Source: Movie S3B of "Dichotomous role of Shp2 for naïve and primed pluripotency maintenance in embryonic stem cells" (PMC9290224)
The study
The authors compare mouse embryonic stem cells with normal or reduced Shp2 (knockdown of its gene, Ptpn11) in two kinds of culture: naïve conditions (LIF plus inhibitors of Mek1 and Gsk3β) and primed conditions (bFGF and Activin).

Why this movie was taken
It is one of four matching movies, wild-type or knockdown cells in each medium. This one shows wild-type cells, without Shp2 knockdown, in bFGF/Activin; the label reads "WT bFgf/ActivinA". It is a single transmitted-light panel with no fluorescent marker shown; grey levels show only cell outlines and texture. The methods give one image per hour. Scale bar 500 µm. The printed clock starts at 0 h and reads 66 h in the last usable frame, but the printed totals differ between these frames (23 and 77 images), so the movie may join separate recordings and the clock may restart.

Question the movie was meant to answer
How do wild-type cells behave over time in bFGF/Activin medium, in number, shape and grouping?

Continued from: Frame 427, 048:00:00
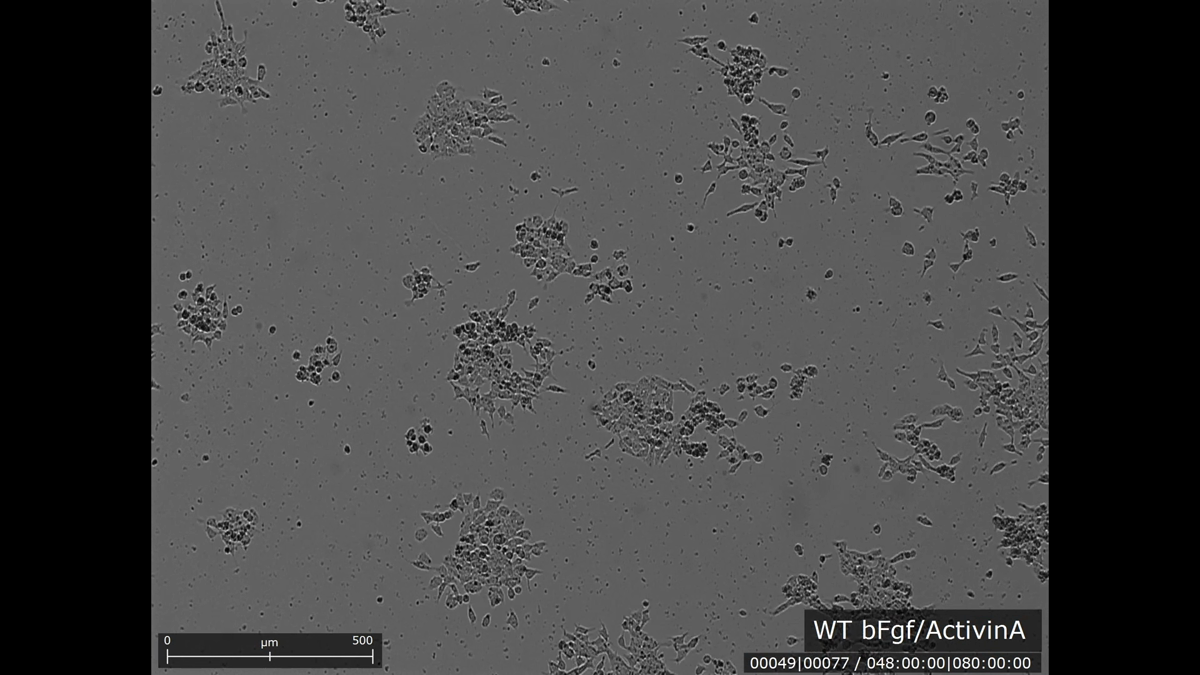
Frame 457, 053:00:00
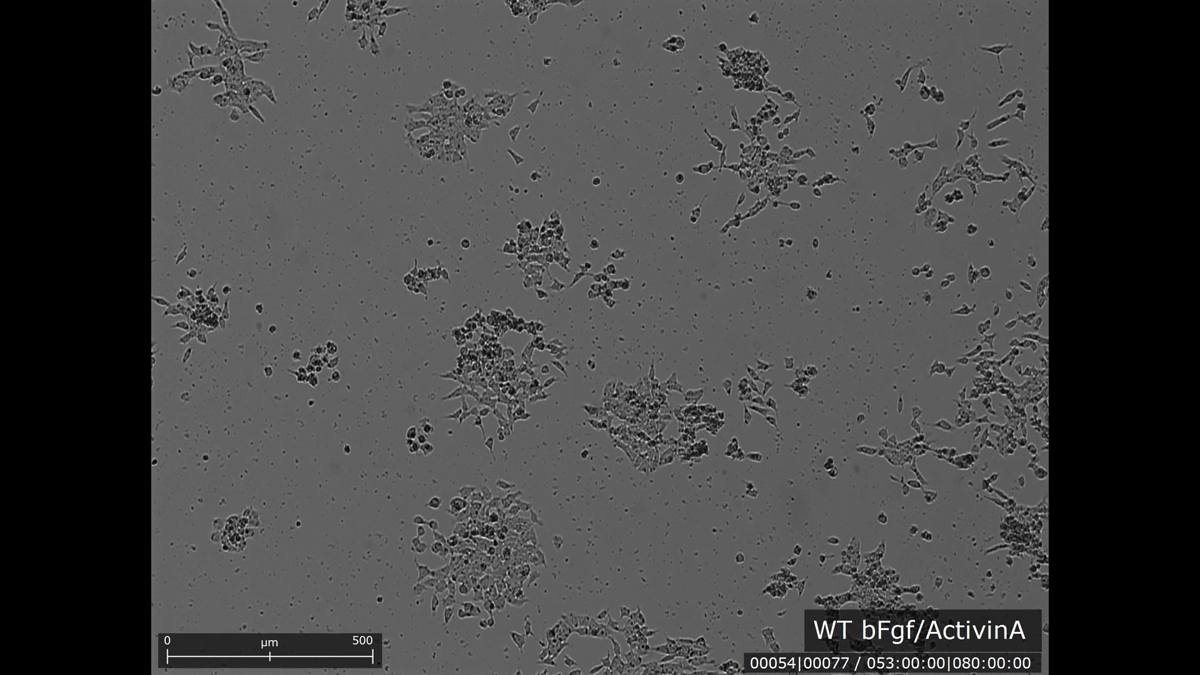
The colonies keep loosening, but the released cells do not all stay solitary. Among the dispersed upper-right cells, spindle cells meet end to end, and by 51 h several form a branching strand over 200 µm long, whose shape still changes hourly to 53 h. Their crawling machinery therefore stays active while they re-form contacts, perhaps through remaining cadherin, which argues against permanent loss of adhesion. Chance collision could also contribute.

The upper-left colony changes most: by 53 h its compact body has opened into a branched network of elongated cells. The smooth colony to its right releases a few pointed cells, and the colony at the lower edge opens into an arc around bare substrate, probably as its cells pull outward.

The two big colonies scarcely widen, yet the largest keeps loosening: its internal gap opens through the upper-right rim at 51–52 h, leaving a dense upper arc, and its lower rim sheds single cells. Dispersal therefore does not depend on a colony expanding. Two compact clusters remain unchanged, and the persistent rounded group among the crawling cells still has not spread, favouring poor attachment over mitosis. Priming stays unreadable.

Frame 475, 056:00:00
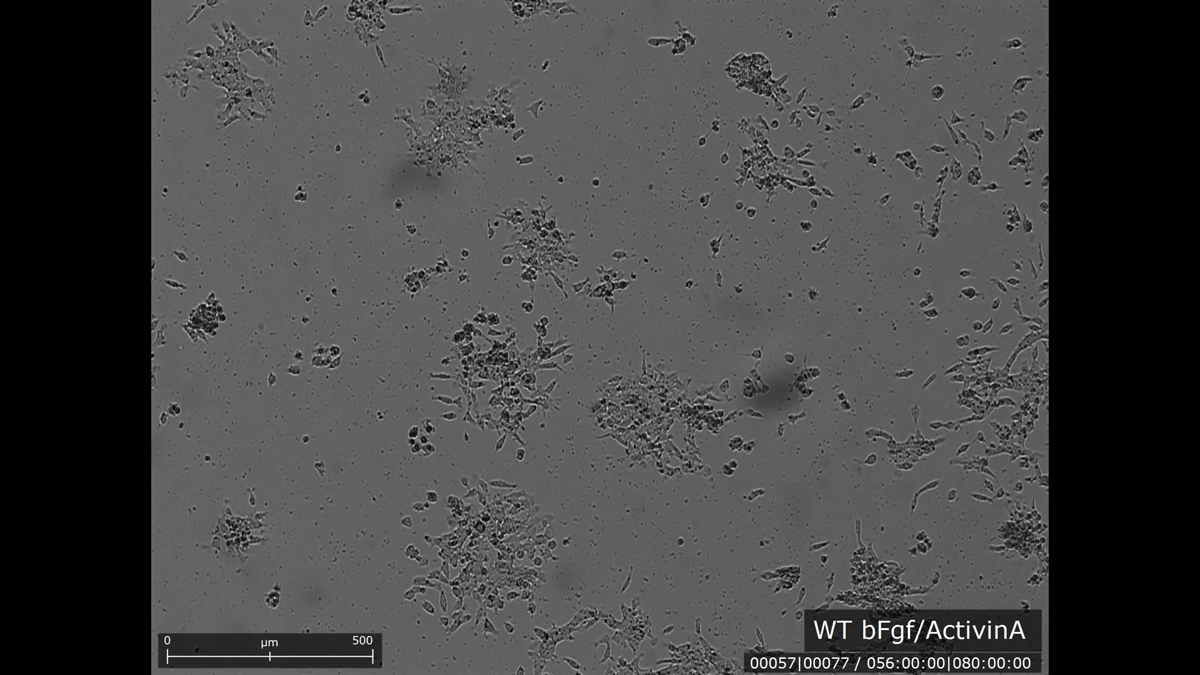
Dispersal speeds up abruptly in the last hour. From 53 to 55 h, crawling is gradual: the colony below centre extends a tapered process from its right rim toward a neighbouring group, and a slender doublet on bare substrate stretches, then lies as two separate bodies by 56 h, either daughters or two cells pulling apart. By 56 h the largest colony's dense upper arc has loosened into separate cells, the colony to the right of the upper-left network bristles with protrusions, and the branching upper-right strand is mostly single cells and short chains. Its contacts were therefore transient.

Several round groups appear on open substrate in that same hour and others vanish, as at 31 h, so another medium change or similar disturbance is likely. It could have stripped weak contacts or renewed the growth-factor stimulus. Responses still differ: the spiky left-edge island contracts into a compact cluster, whereas the lower-left one puts out points. Such opposite shape changes fit a shifting balance of contractility and adhesion; priming remains unreadable.

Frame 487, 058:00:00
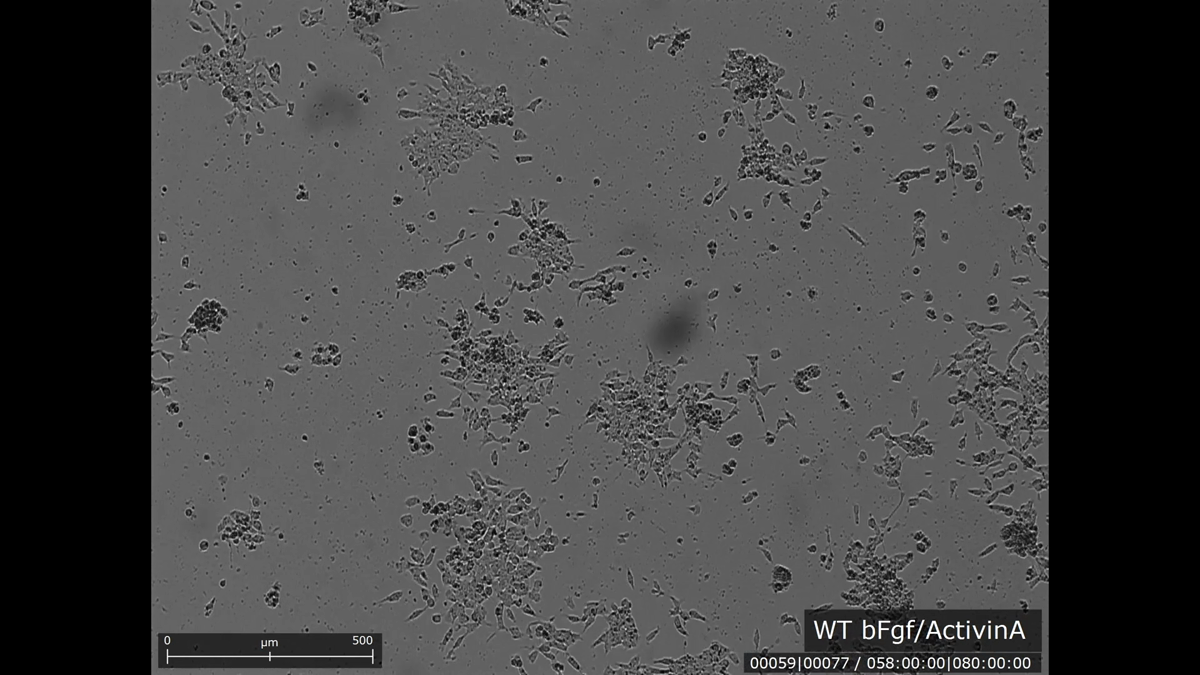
The cells released or rounded at 56 h recover only in part, while dispersal goes on. Within an hour, some round cells along the largest colony's upper arc flatten into angular, touching cells. This supports a brief disturbance of adhesion rather than widespread death, probably followed by integrin re-engagement and renewed cadherin contact. Yet several small groups above that colony remain rounded and detached at 58 h, and across the field the number of free single cells and small clumps rises, both rounded and elongated. The colony does not measurably widen.

Elsewhere protrusion continues. By 57 h the colony below centre bears pointed cells around most of its rim, and the small star-shaped group above it has drawn out into parallel spindles; both persist at 58 h. Cells again bridge the two upper-right colonies, the dispersed cells beyond them regroup into new short chains, and the lower-right colony sends a thin strand over 100 µm long to the group above it by 58 h. Crawling thus both breaks and makes contacts.

Other groups contract instead: a spread patch near the lower right becomes a compact ball by 57 h, and the lower-left island loses most of its points by 58 h. Small compact clusters stay unchanged. Shape still cannot establish priming.

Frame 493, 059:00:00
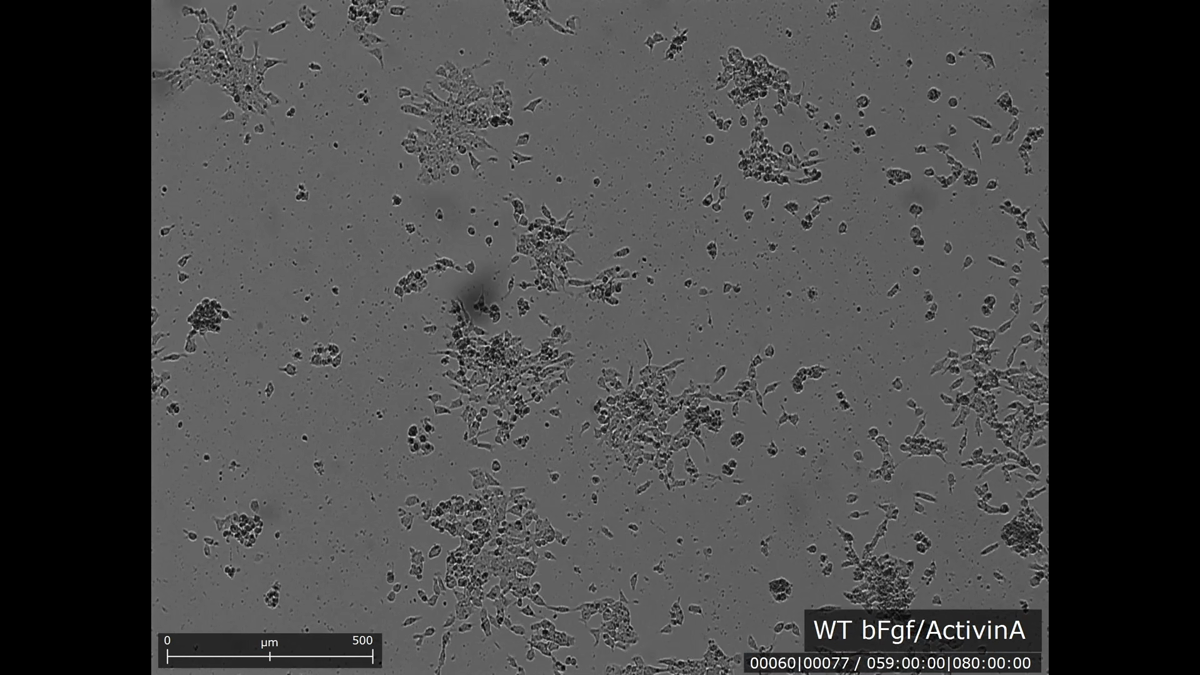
Crawling cells keep exchanging partners within the hour, and colonies are now being linked by strands of cells as well as shedding them. The colony below centre and the small spindle group to its upper right, separate at 58 h, are joined by a thin chain of elongated cells. Another narrow strand runs from the big colony at lower centre to the small colony on its right. Such chains probably form when protruding cells meet and hold on through remaining cadherin contacts, while integrin traction stretches them. The long strand from the lower-right colony to the group above it has gone, leaving a short process.

Shapes still change in both directions. The upper-left network draws its scattered cells into a more continuous body with long tapered arms, and its right-hand neighbour flattens into a radiating sheet with fewer rounded cells, continuing the recovery since 56 h. An upper-right chain contracts into a clump, and the ball that formed at 57 h stays compact. Rapid, reversible changes fit fluctuating adhesion and contractility, not a fixed change of fate. No net growth is measurable in one hour.

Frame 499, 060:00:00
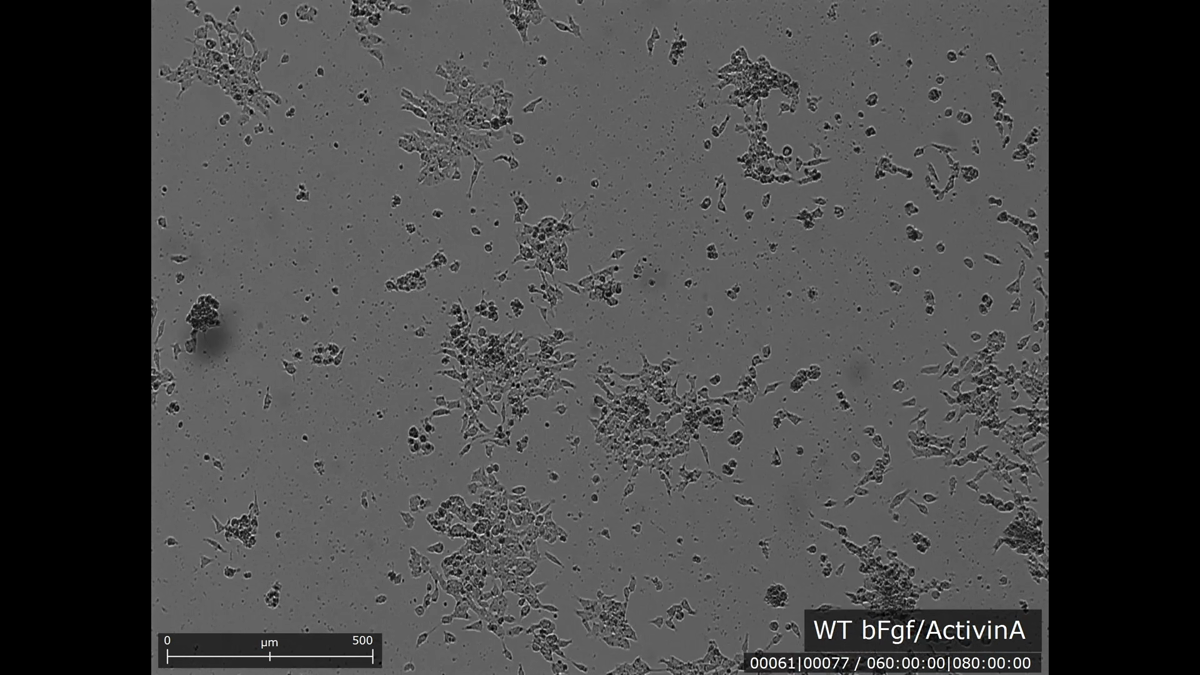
The crawling cells keep breaking and re-making contacts, so the cellular bridges seen at 59 h are only partly stable. The strand between the big lower-centre colony and the small colony on its right is gone by 60 h, leaving the two separate. The small colony near the centre has also pulled apart from the group at its lower right. The chain on the right side of the colony below centre still holds. Traction along a strand one or two cells wide probably exceeds the strength of its few cadherin contacts.

Protrusion and retraction continue side by side. The upper-left network has withdrawn most of its long arms into a more compact body. In its right-hand neighbour, a short triangular cell at the lower rim has become a spindle roughly 100 µm long, consistent with early escape from the colony. The lower-left island again extends points, while the chain beside the small curved group contracts. Most small rounded clusters stay unchanged. Neither net growth nor priming can be read over this hour.

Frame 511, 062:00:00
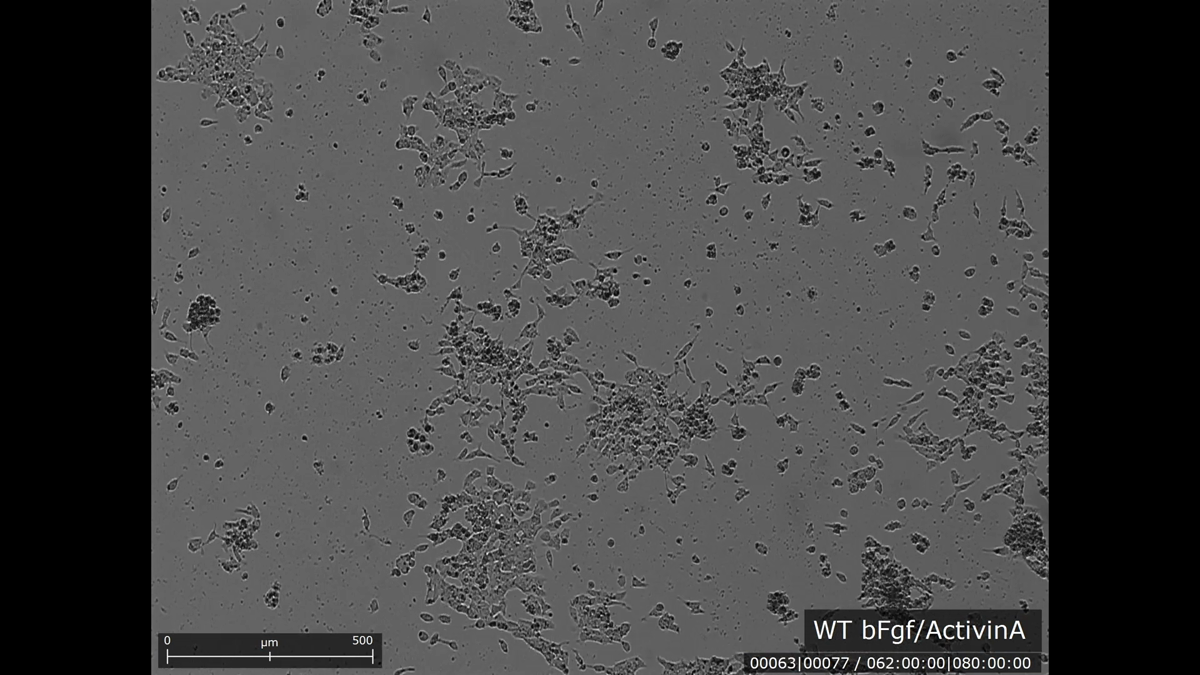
The colonies keep pulling apart and rejoining, and the two largest central ones have now made contact. The narrow bare gap between the largest colony and the one below centre is crossed by a chain of cells by 62 h, probably as rim cells spread and re-form cadherin junctions. The big lower-centre colony likewise takes in a small group at its lower rim, now part of a tapered arm.

Elsewhere traction seems to prevail. The small colony near the centre extends processes roughly 100 µm long, the compact group to its left grows a tapered process from 61 h, and the left-edge cluster puts out fine ones. The colony right of the upper-left network opens gaps within its sheet. Its rim spindle is gone by 61 h, with only shorter cells nearby, so whether it retracted or escaped is unclear. The lower-right colony and lower-left island withdraw their longest points, so protrusion remains locally reversible. Priming stays unreadable.

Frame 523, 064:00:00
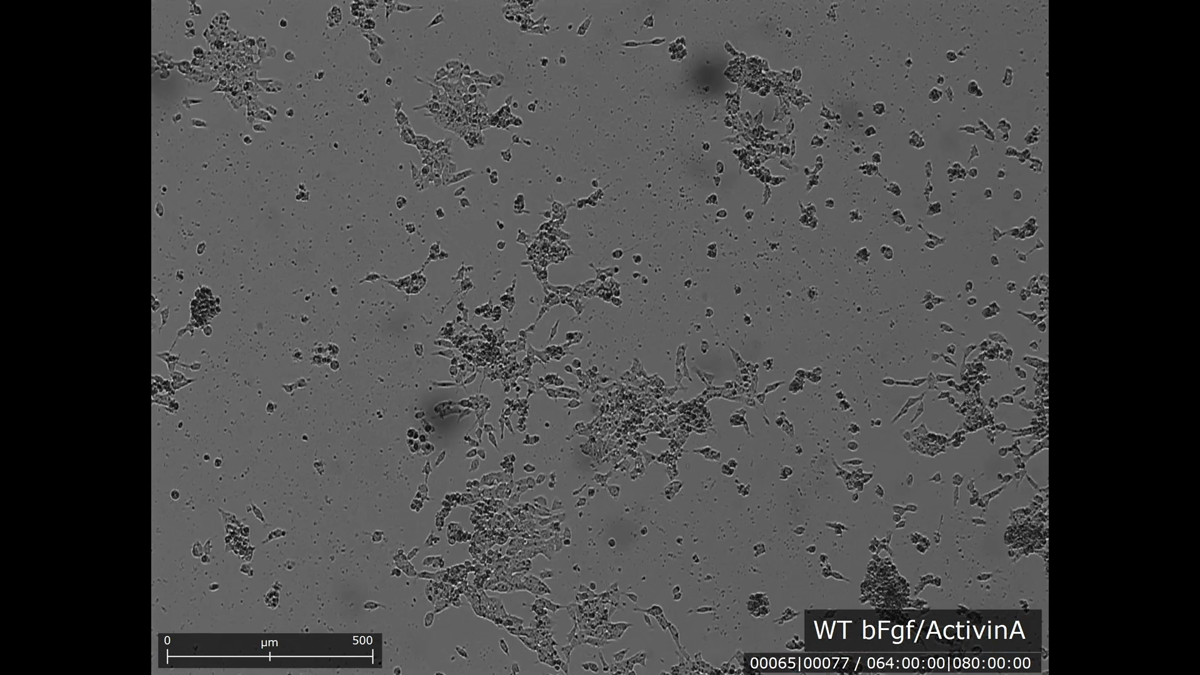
The cells keep remodelling their contacts, and traction is now opening several colonies from within while neighbouring fragments reconnect. The clearest break is in the colony right of the upper-left network: its gapped sheet parts by 63 h into a larger upper and a smaller lower fragment, and at 64 h bare substrate about 25 µm wide separates them. Each fragment rounds off its facing edge and the upper one closes its gaps, as expected once tension across the lost contacts is released.

Elsewhere, the upper-right colony opens around a central gap, and the colony at the right becomes arcs of cells around bare substrate, probably because rim traction exceeds internal cohesion. The largest colony thins below, and its chain to the colony below centre looks thinner and perhaps interrupted, so that contact may be weak.

In contrast, the small central colony withdraws its long left process and by 63 h has rejoined the group at its lower right. That bridge broke by 60 h, so separation there was reversible; by 64 h it is still joined and tapers toward the largest colony. The compact group to its left likewise links with the small group above it, probably as protruding cells catch one another and re-form cadherin junctions. Neither net growth nor priming is readable.

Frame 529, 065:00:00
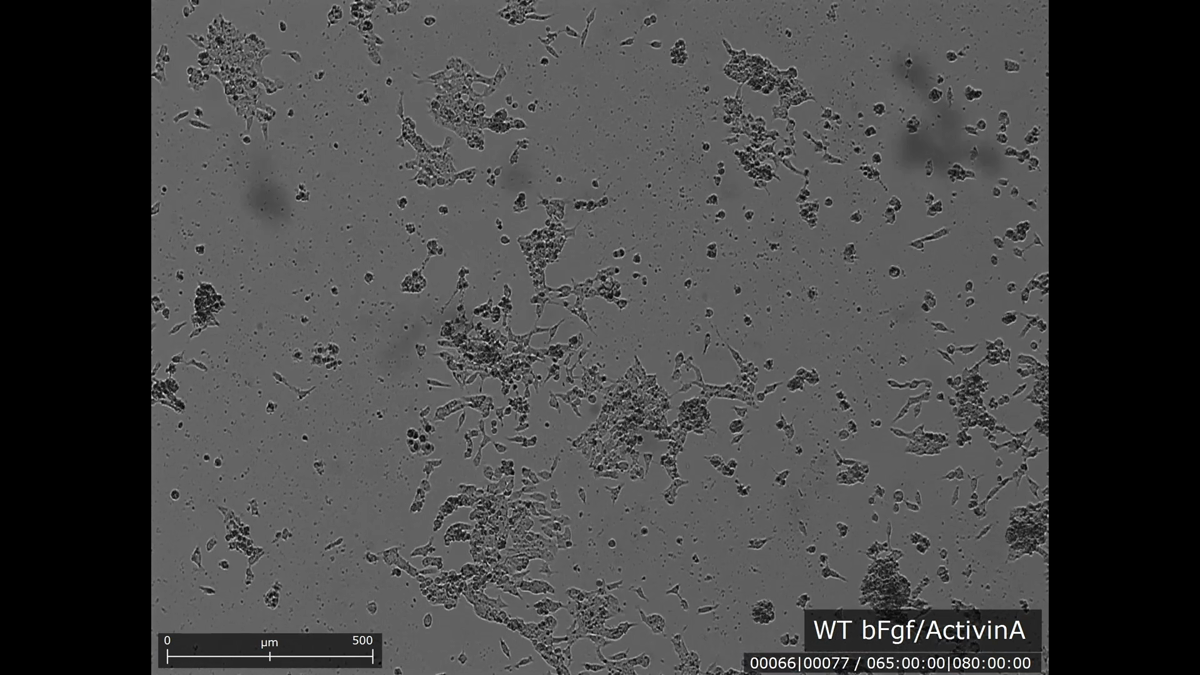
The cells keep shifting their colonies between tearing apart and drawing together. In the upper-right colony, the contact left of the gap thins to a slender thread, while on the right a short chain of cells newly joins the upper and lower masses; the lower part also sends a tapered process to a small group beyond. Rim traction is probably stretching the few remaining cadherin contacts on one side, even as protruding cells make new ones on the other.

The right-hand colony closes up: its upper arc draws into a compact knot and the bare centre largely closes, so that opening was reversible and contractility seems to have won locally. In the colony below centre, the right lobe rounds into a denser cluster, partly separated by a new cleft, though its outer chain holds. The compact group left of the small central colony withdraws its process but keeps a thin link above. The big lower-centre colony extends its left arm by about 30 µm, almost to a single cell beyond. Neither net growth nor priming can be read over this hour.

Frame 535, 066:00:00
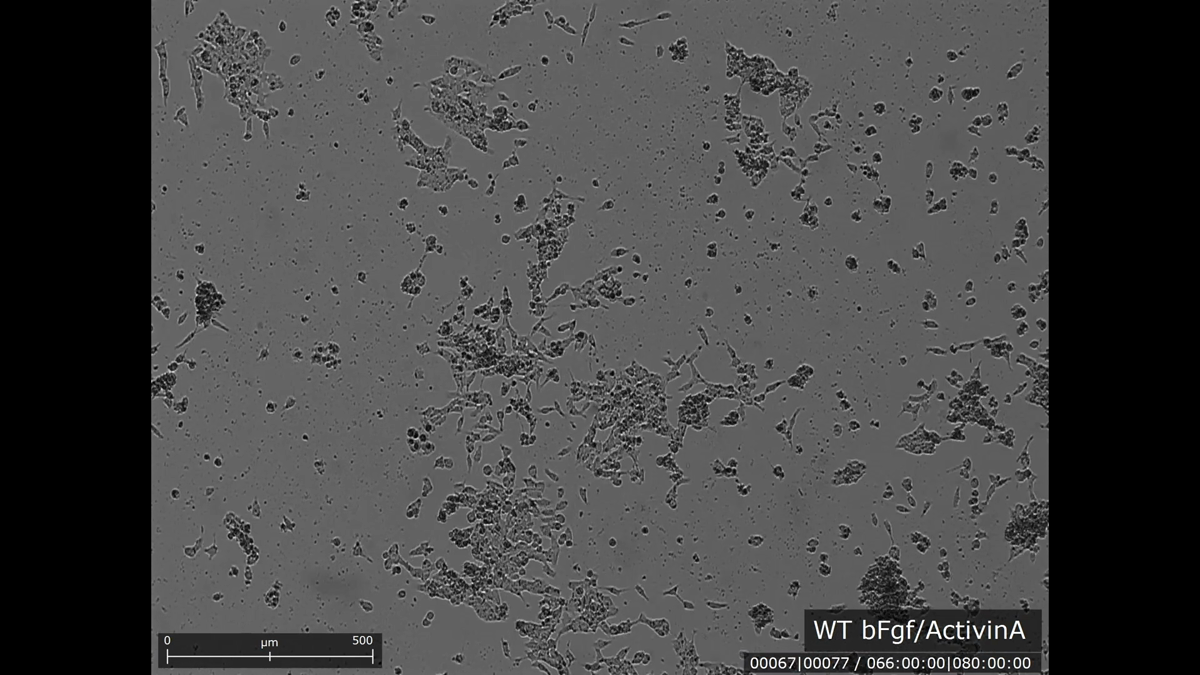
The cells are still trading contacts, with colonies breaking in one place and linking in another within the hour. The big lower-centre colony loses the middle of its lower arm, whose far end now adjoins the group on its right. In the upper-right colony the chain that joined the two masses on the right at 65 h has parted, leaving cells hanging from the upper mass, so the masses are held mainly by the thin thread on the left. The right-hand colony's dense core has joined the patch at its lower left, while single pointed cells above it line up as a chain. These exchanges fit brief cadherin contacts re-formed by crawling cells and strained by traction.

Protrusion stays local and reversible. The left-edge cluster puts out two tapered processes, and slender strands over 100 µm long appear beside the upper-left network, but the lower-left island and a small patch above the lower-right colony draw in their points. Many small rounded clusters remain unspread. One hour shows no net growth, and shape cannot establish priming.

